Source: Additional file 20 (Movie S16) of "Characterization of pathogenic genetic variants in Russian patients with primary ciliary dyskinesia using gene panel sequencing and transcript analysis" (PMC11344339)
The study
The authors examine 21 Russian families diagnosed with primary ciliary dyskinesia, an inherited disorder of motile cilia. They sequence a gene panel, test variants by transcript analysis, and film living ciliated airway cells from patients.

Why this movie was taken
It is one of a series with one high-speed video per proband. This one is from PCD-#16 II1, a 15-year-old boy with two different heterozygous variants in HYDIN, which encodes a protein of the ciliary central pair apparatus. Cells were brushed from the airway (nasal or bronchial; not stated for this clip), suspended in saline and placed under a coverslip. Imaging is unlabelled phase contrast with a 40X objective; no colour is a marker. The camera was set to 124 frames per second, and the study's video files were analysed in slow motion; playback rate and scale are not given. Cilia were recorded from above and from the side. The first and last frames show different views, so there may be more than one clip or field.

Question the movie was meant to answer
Do the cilia on this patient's airway cells move, on how many cells, and with what beat pattern and coordination?

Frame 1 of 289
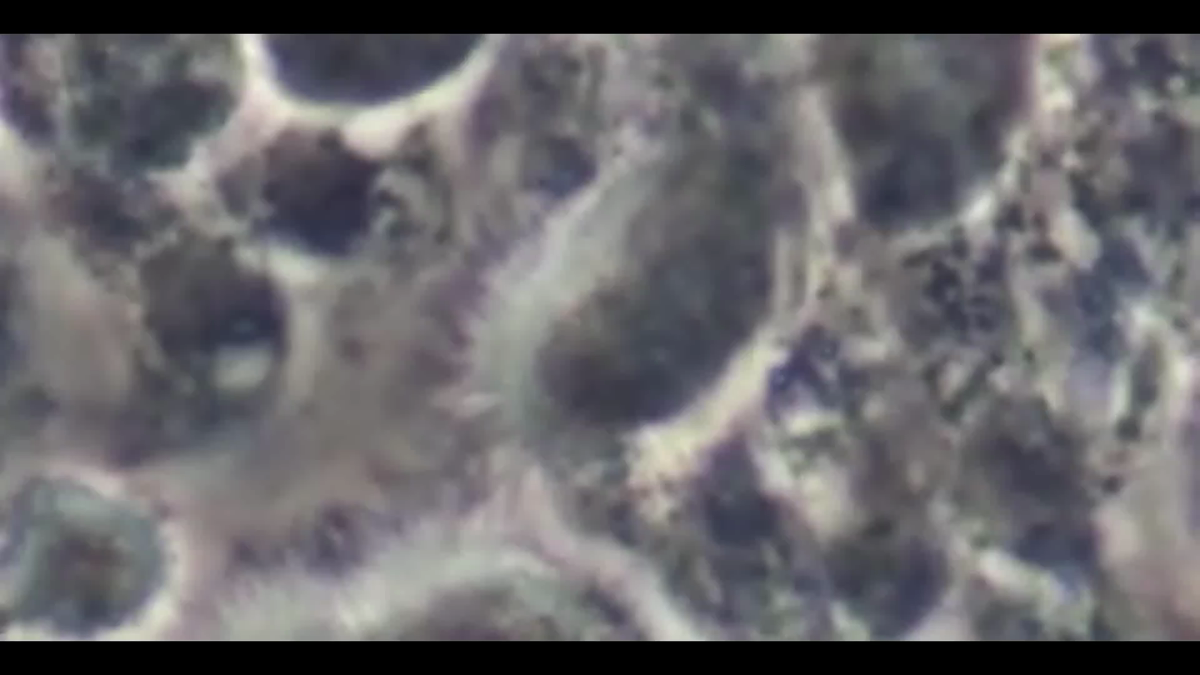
Ciliated airway epithelial cells, brushed loose from their sheet, still carry cilia: a dense, brush-like fringe lines one face of the large central cell or cell cluster, and a second fringe borders its neighbour below. The opposite edge of the central body has only a smooth phase halo, consistent with cilia being confined to the apical surface. Rounded cells and granular material, probably shed cells, mucus and debris, crowd around them.

Each such cell normally bears a couple of hundred motile cilia. In each cilium, dynein arms slide nine outer doublet microtubules, while the central pair, acting through radial spokes, helps control which dyneins pull and when. This produces a fast, wide bend with a distinct recovery stroke, and neighbouring cilia beat in waves that move mucus. HYDIN builds the C2b projection of the central pair. In other patients, its loss usually leaves the dynein arms and 9+2 layout intact, but cilia beat stiffly, with reduced bending and poor coordination, or stand still.

Here the cilia are present and look roughly normal in density, with some tips resolved as separate, fairly straight spikes. Ciliogenesis has therefore not failed outright, but one frame cannot tell stiff cilia from cilia caught mid-stroke; the coming frames test that.

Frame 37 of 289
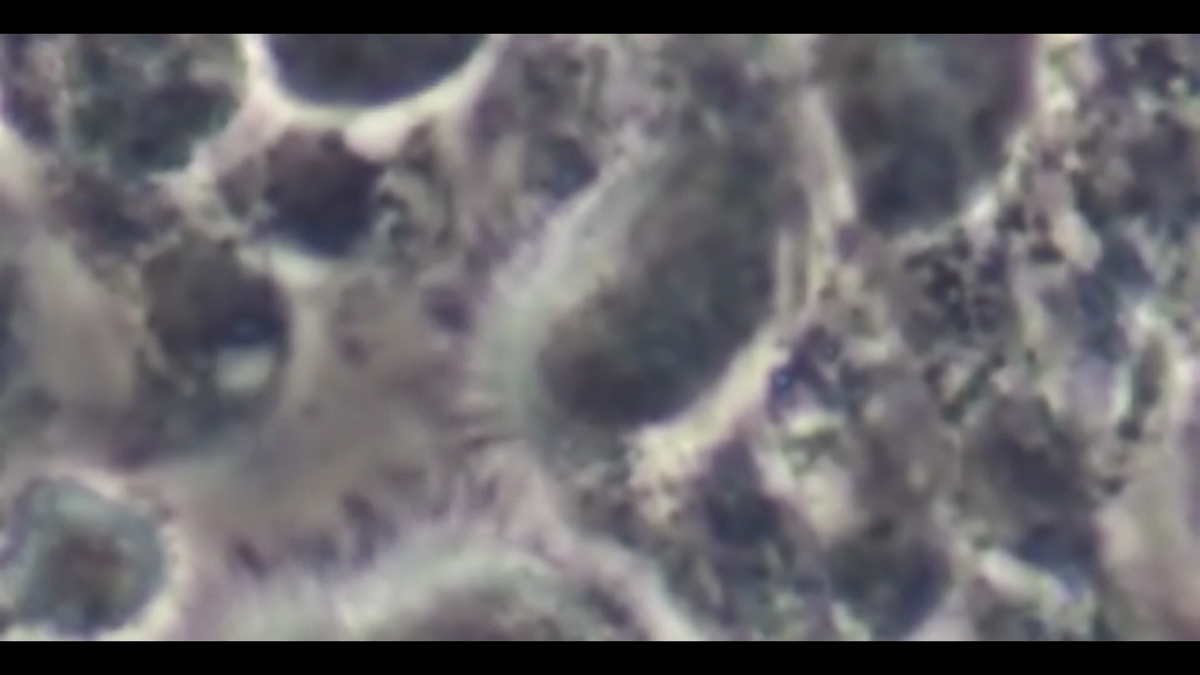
The cilia on both facing fringes beat rhythmically, so dynein-driven sliding survives and is switched on and off cyclically in this patient's axonemes. The upper tuft on the central cell gathers near frames 6, 22 and 37, about every 16 frames, while tips midway along the lower neighbour gather near 12, 24 and 37, about every 12–13 frames. The cell bodies and ciliary bases hold still, so jostling of whole cells cannot explain the movement. The two cells evidently set their own rhythms. If each movie frame is one camera frame, these are roughly 8 and 10 beats per second, but that correspondence is unknown.

Many shafts lean as fairly straight rods, as stiff cilia would. However, some near the junction of the two cells appear to curve into short hooks around frames 4 and 20, and tips along the lower fringe fold into a low streak nearly parallel to the surface at 9–12. Appreciable bending, or overlap of steeply tilted tips, therefore occurs; uniform rigidity is unlikely. Neighbouring tufts lean differently and no wave runs along either fringe, compatible with faulty central-pair control.

A small particle in the gap stays put, so transport is not evident, although it may be stuck to the glass or mucus.

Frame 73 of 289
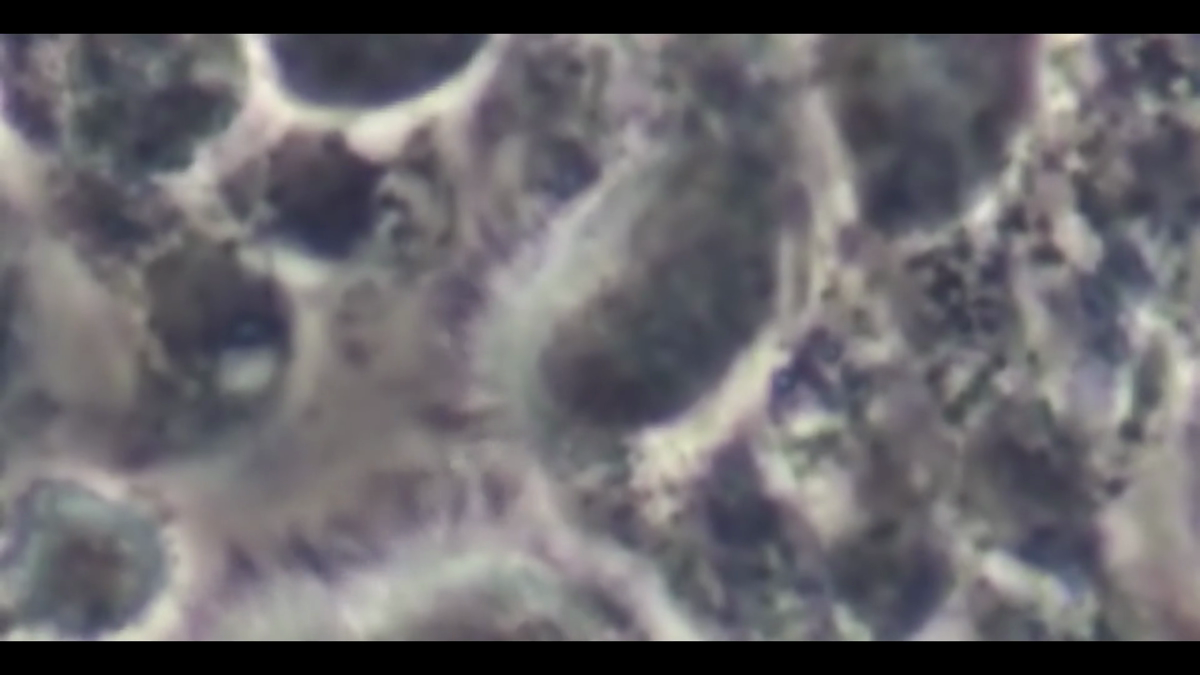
The cilia on both cells keep beating with no pause, so their dyneins still have ATP and keep alternating. The tuft on the central cell condenses into a dark wedge around frames 43–46 and again at 61–64, with an overall cycle of about 16–17 frames. Tips midway along the lower neighbour gather and separate about every 13 frames. Two adjacent cells holding different rates cannot stay in step, so whatever couples their cilia through the narrow fluid gap is too weak to lock them together.

Within each cell, adjacent cilia still converge in small groups, so local coupling, probably through fluid or sticky mucus, is not lost. No wave can be followed from group to group, which is compatible with poor central-pair control but does not prove it. The wedge stays at the same place on the fringe while its tips swing, as expected of anchored cilia rather than drifting material.

The particles between the fringes stay put. Effective flow remains undemonstrated, since they may be stuck.

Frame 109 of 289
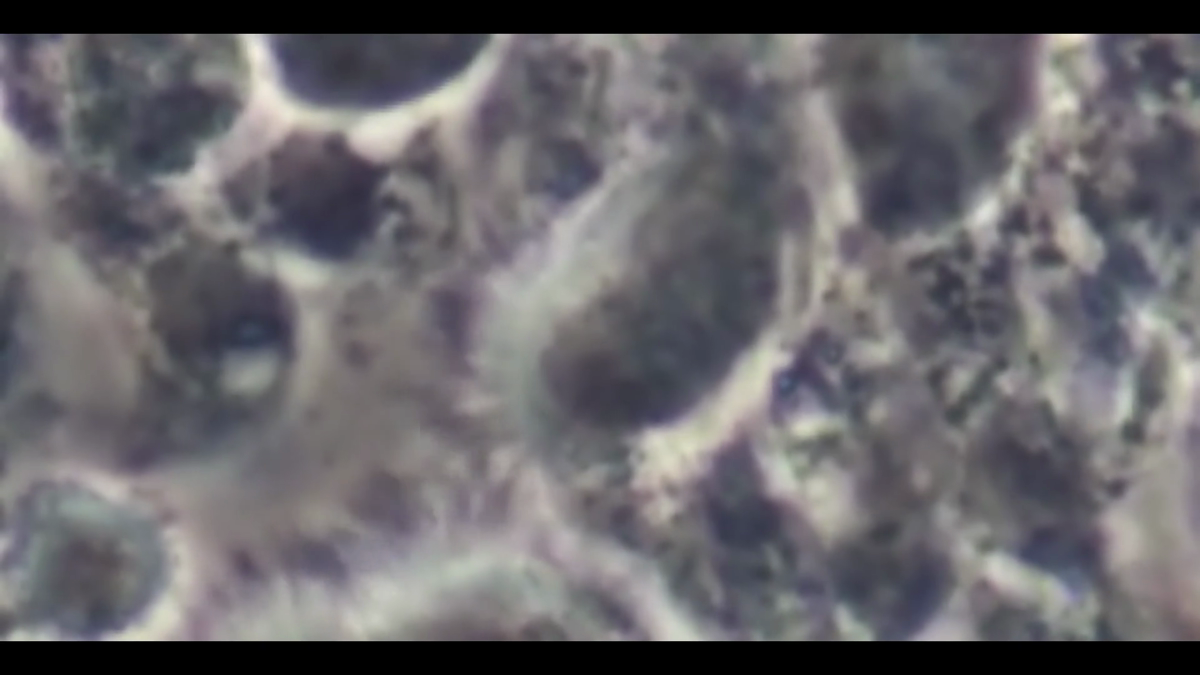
The cilia keep beating on both cells, each at the rate it held before: about 16–17 frames per cycle on the central cell and about 13 midway along the lower neighbour. Toward the far end of the lower fringe the tips move less and repeat irregularly, so the beat is not uniform even within one cell.

Two neighbouring tufts on the central cell gather close together in time. The one nearer the lower cell is densest near frames 73, 90 and 104, and the next one up follows near 75, 93 and 109, a lag of about two to five frames. Groups on one cell can thus share a rhythm over a short distance, probably through fluid drag or shared mucus, which would not itself require normal C2b function. The lag could look like a short piece of a travelling wave, but it is not continued along the fringe, and the other cell does not join it.

Many cilia move as leaning shafts, compatible with limited bending, though cilia near the junction loop over visibly around 87–91. The particles in the gap remain in place despite this beating, so transport is undemonstrated.

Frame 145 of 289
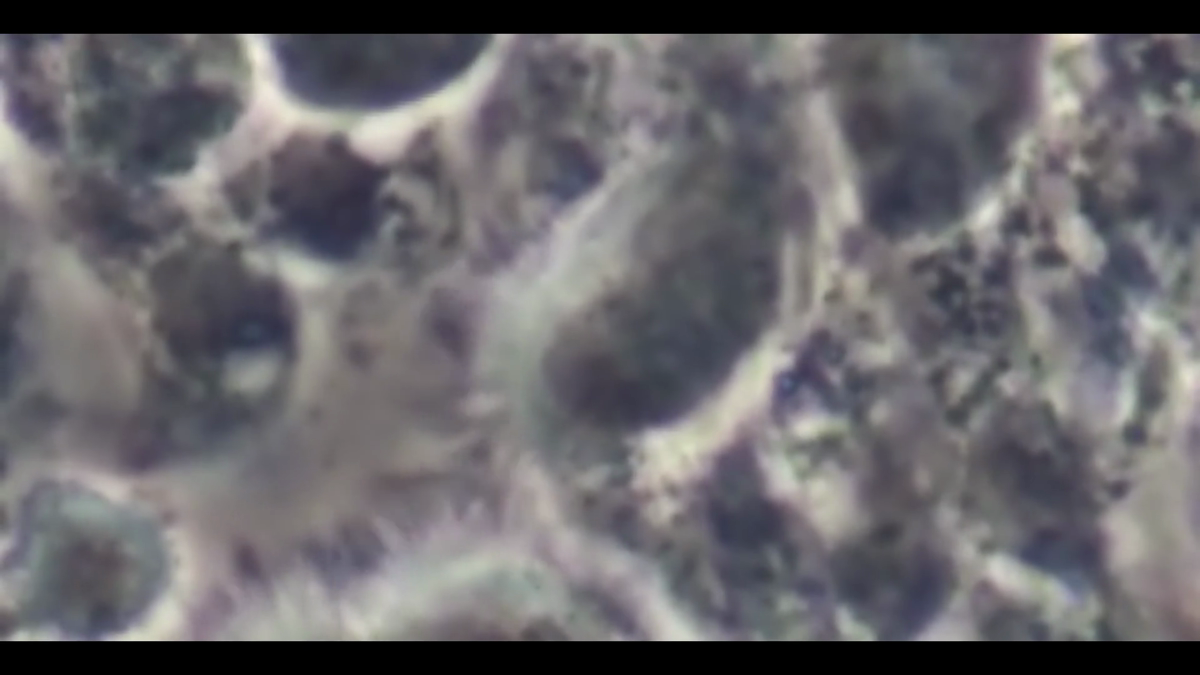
The cilia on both cells keep beating without a pause, and part of the lower neighbour's fringe bends or tilts strongly. Where this fringe nears the central cell, a dark tuft at frames 142–143 spreads within about two frames into a low, slightly arched streak lying almost parallel to the surface at 144–145; a fainter streak appears at 121–122. Between them the tips re-form clumps and spikes. Such rapid folding means that at least some axonemes are not uniformly stiff, although overlapping tips could exaggerate the bend. The interval between the two streaks is roughly two of this cell's 13-frame beats.

The upper tuft on the central cell remains rhythmic, densest near frames 109, 124 and 140, so it pulses every 15–16 frames while staying recognisable throughout. The tuft below it gathers around the same time near 121, then shows no clear pulse after about 135. Their shared timing is therefore partial, as expected of weak local coupling.

Neighbouring groups bunch locally, but no wave crosses either fringe. The gap particles stay put, so the beating produces no demonstrable transport.

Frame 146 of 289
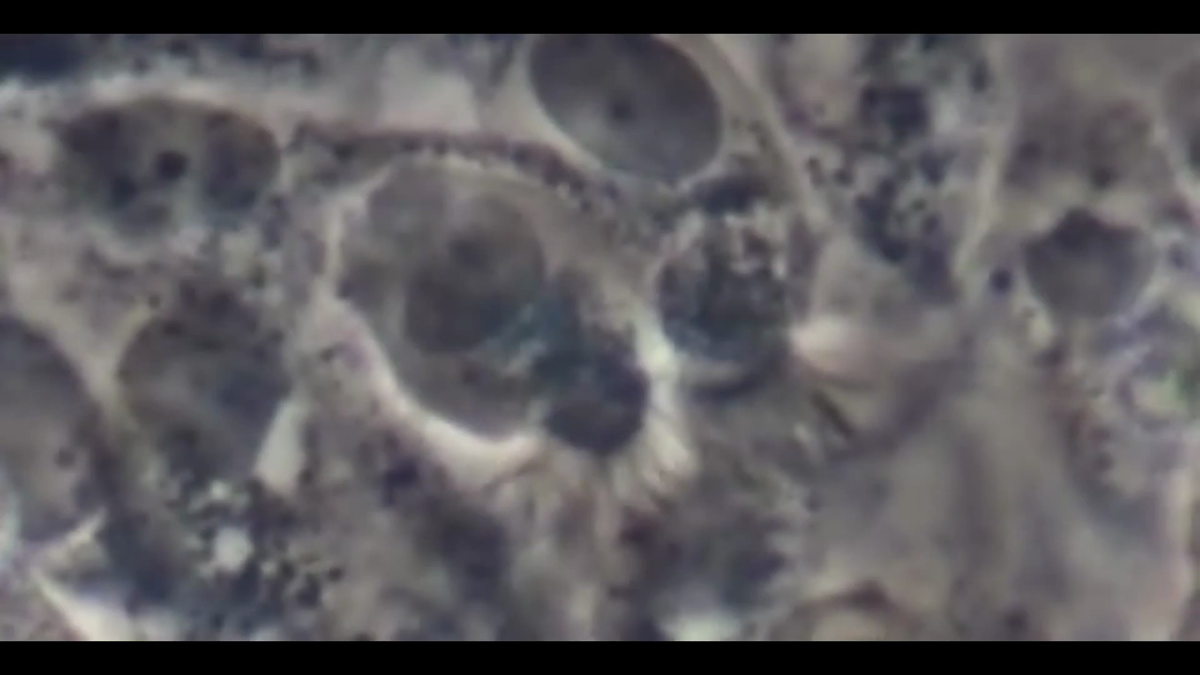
The recording now moves to a different group of cells, so the abrupt change between these consecutive frames is not a ciliary response, and the tufts followed so far cannot be traced further. The new field gives a second sample of the same patient's epithelium.

Here a dark, rounded body at the edge of a cell cluster carries a fan of fairly long cilia on its free side, while the adjoining edge shows only a smooth phase halo. Its shafts splay outward, mostly straight, with several grouped into tufts. The granular neighbour has fine oblique streaks beyond its lower edge that are probably cilia too. Ciliary assembly therefore looks preserved in this field as well, as expected if the HYDIN variants affect central-pair function rather than ciliogenesis.

Straight shafts in one frame could be stiff, stationary or between bends. Coming frames must show whether these cilia also beat, and whether their bending is wider or more restricted than in the first field.

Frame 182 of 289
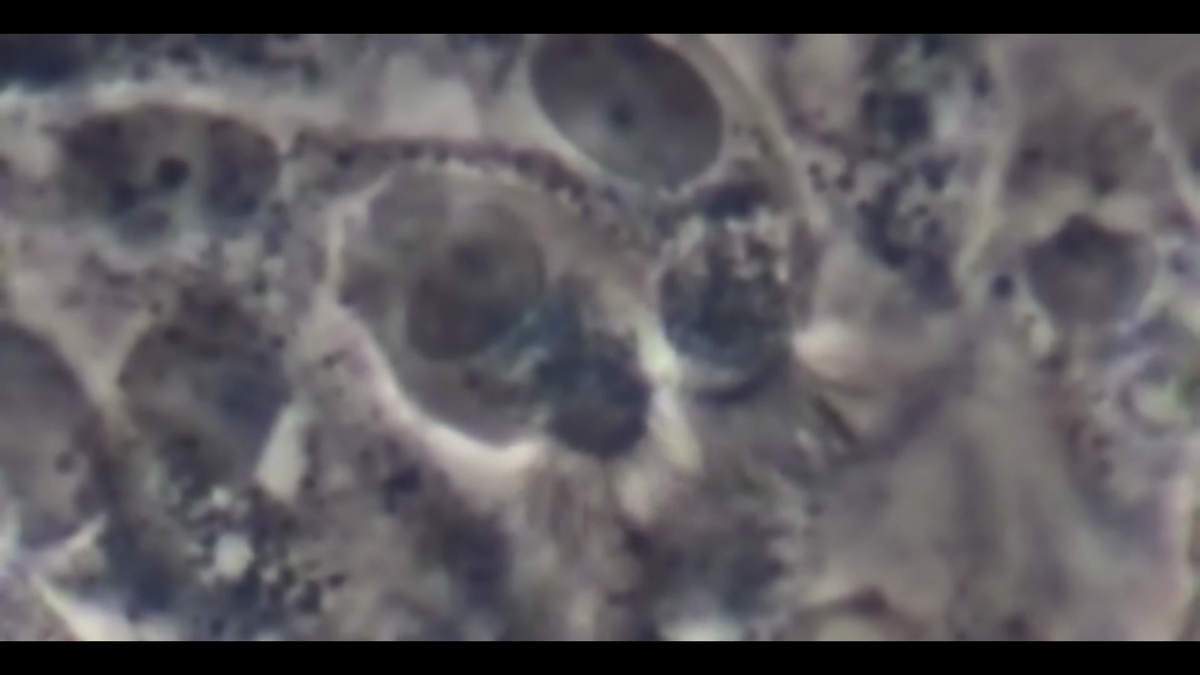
The cilia on the dark rounded cell of this second field beat too, so the straight shafts at frame 146 were not immotile. Those nearest the smooth halo lie low beside it from 146 to about 153, stand outward by 157–160, lie low again at 169–174 and swing out once more by 182. This cycle takes about 24 frames, slower than either cell in the first field, and no faster beat is hidden within it. The cell body and ciliary bases barely move, which argues against passive jostling. Dynein-driven sliding therefore works in both sampled cell groups, but at different rates.

The low-to-outward swing covers a considerable angle, but most shafts tilt with little visible curvature. This fits restricted bending from faulty central-pair control, without proving it. Neighbouring cilia bunch and spread, yet no wave can be followed around the fan.

The granular neighbour's streaks hardly change: they shift far less than the fan's tips and show no stroke of their own. If they are cilia, they are probably not beating. Nearby granules keep their places relative to the cells, leaving useful transport undemonstrated.

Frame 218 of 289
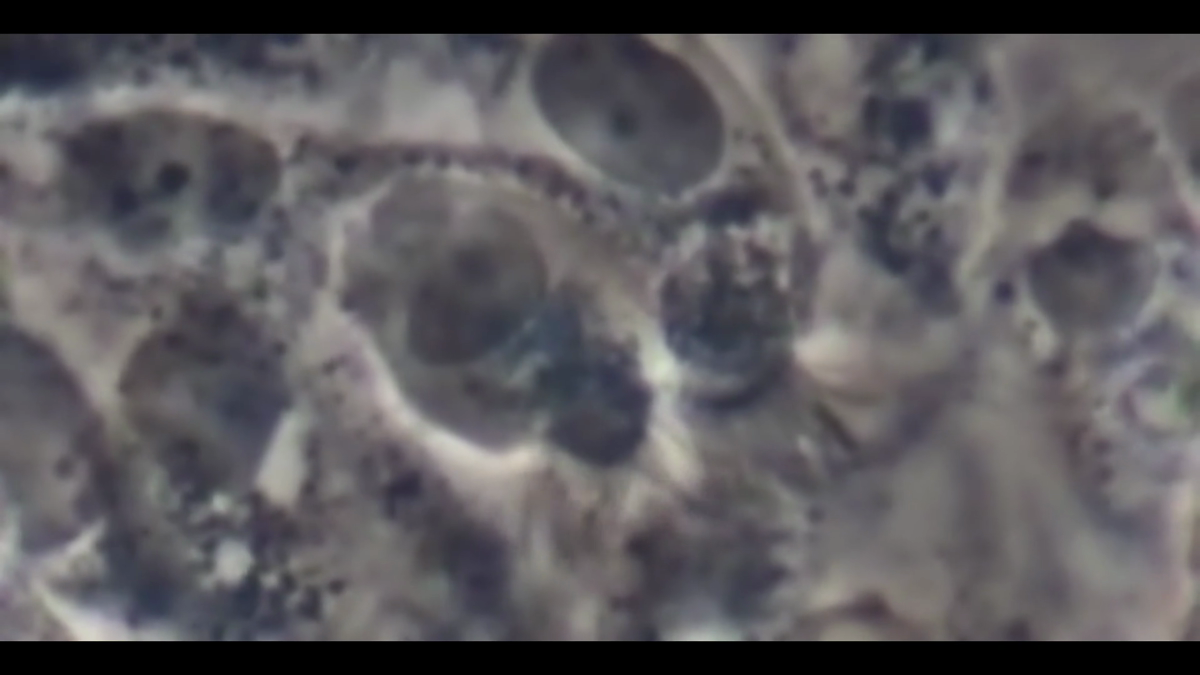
The cilia on the dark rounded cell keep up a repeating beat, so their dyneins alternate without a stall. Beneath the cell, the shafts hang as a loose fan at frame 182, gather into a narrow dark tuft at 186–188 and spread again at 194, where they look shorter. A weaker version of the sequence returns at 206, 212 and 218. The cycle is clearest at the two flanks of the fan, about 24 frames near the halo and near the granular neighbour, and looser beneath the cell. If each movie frame is one camera frame, this is about 5 beats per second, below the median of roughly 7 reported for healthy nasal cilia at 25 °C (PMC8471803); temperature and frame correspondence are unknown here.

The cilia facing the granular neighbour move less, mostly shifting as straight, outward-leaning bundles. This could reflect restricted bending from a defective central pair, or strokes aimed partly along the line of sight, which would also explain the shortening. Circling beats are reported in other HYDIN patients (PMC11369241), but rotation cannot be established from this view. Groups bunch locally, no wave can be followed around the fan, and nearby granules show no directed transport.

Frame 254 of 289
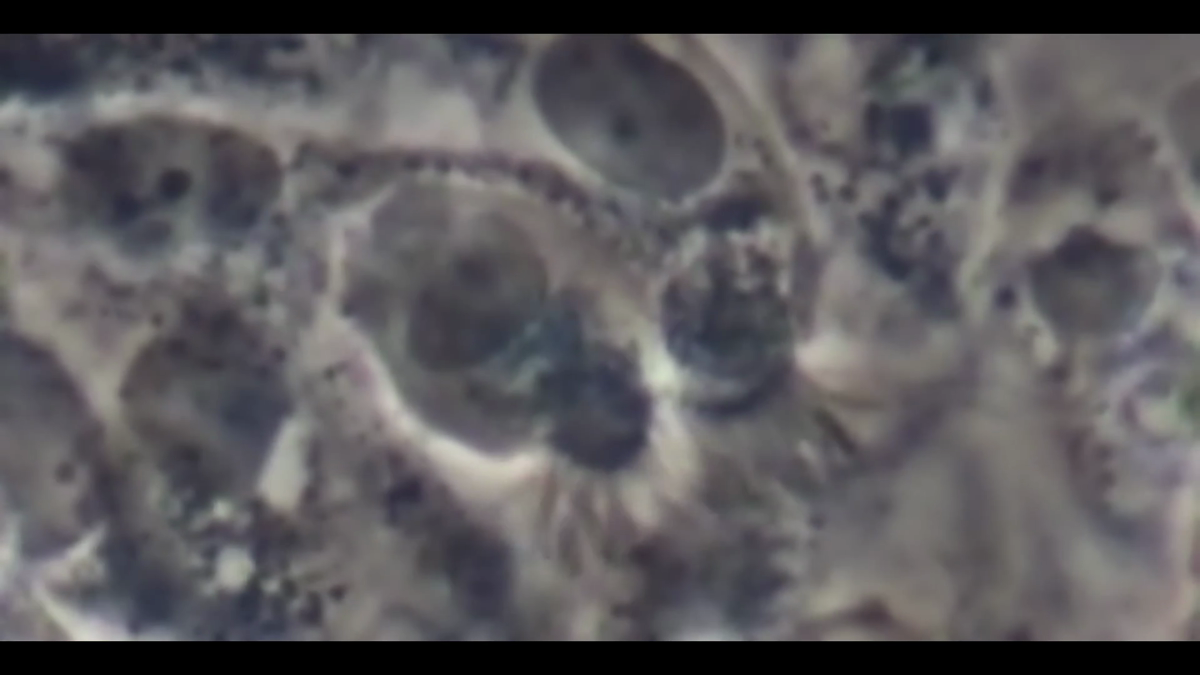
The cilia on the dark rounded cell go on beating without a stall, and the flanks of the fan hold their cycle of roughly 22–25 frames. Beneath the cell the grouping varies from beat to beat: shafts gather into a narrow dark tuft at frame 224, spread into a looser fan by 230, form a thin bundle again near 239, and gather in several clumps around 248–250 before separating into distinct shafts at 252–254. Dynein switching thus stays rhythmic, while which cilia move together changes, probably because neighbours are only loosely coupled.

The cilia facing the granular neighbour splay outward around 230 and draw closer to the cell by 248, largely as straight bundles. Those beside the halo do more: at 245 they arch over toward it with visible curvature, then stand outward by 248–252. Some axonemes therefore bend, and the straight tilting elsewhere may reflect either limited bending from poor central-pair control or stroke direction. No wave crosses the fan, and nearby granules show no directed transport.

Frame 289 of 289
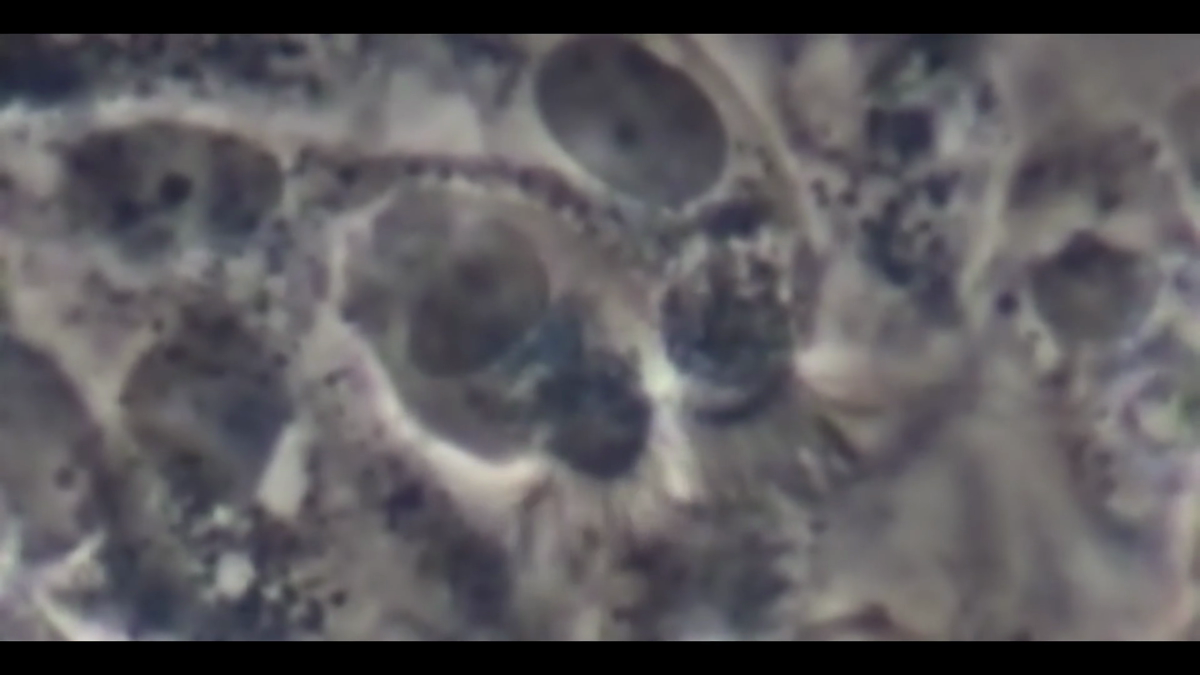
The cilia on the dark rounded cell are still beating as the recording ends. On the side facing the granular neighbour, the shafts splay outward at 254–262, gather into a long, straight bundle close to the cell at 266–270, splay again by about 276–284, and re-form the bundle at 288–289. This return after about 23 frames shows that dynein activity still alternates cyclically at the rate seen since this field began. The cilia beneath the cell repeat less exactly, so grouping varies between beats.

Many shafts tilt with little visible curvature, compatible with poor central-pair regulation from the HYDIN variants, but those beside the halo again arch over toward it at 266–270, so bending is not absent. The granular neighbour's streaks only sway slightly, in much the same rhythm as the dark cell's beat. They are probably rocked by it rather than beating themselves.

Overall, cilia move in both fields without a traceable long wave or demonstrated transport. These views cannot establish the fraction of motile cells, a true rate in beats per second without the playback conversion, or HYDIN as the cause.

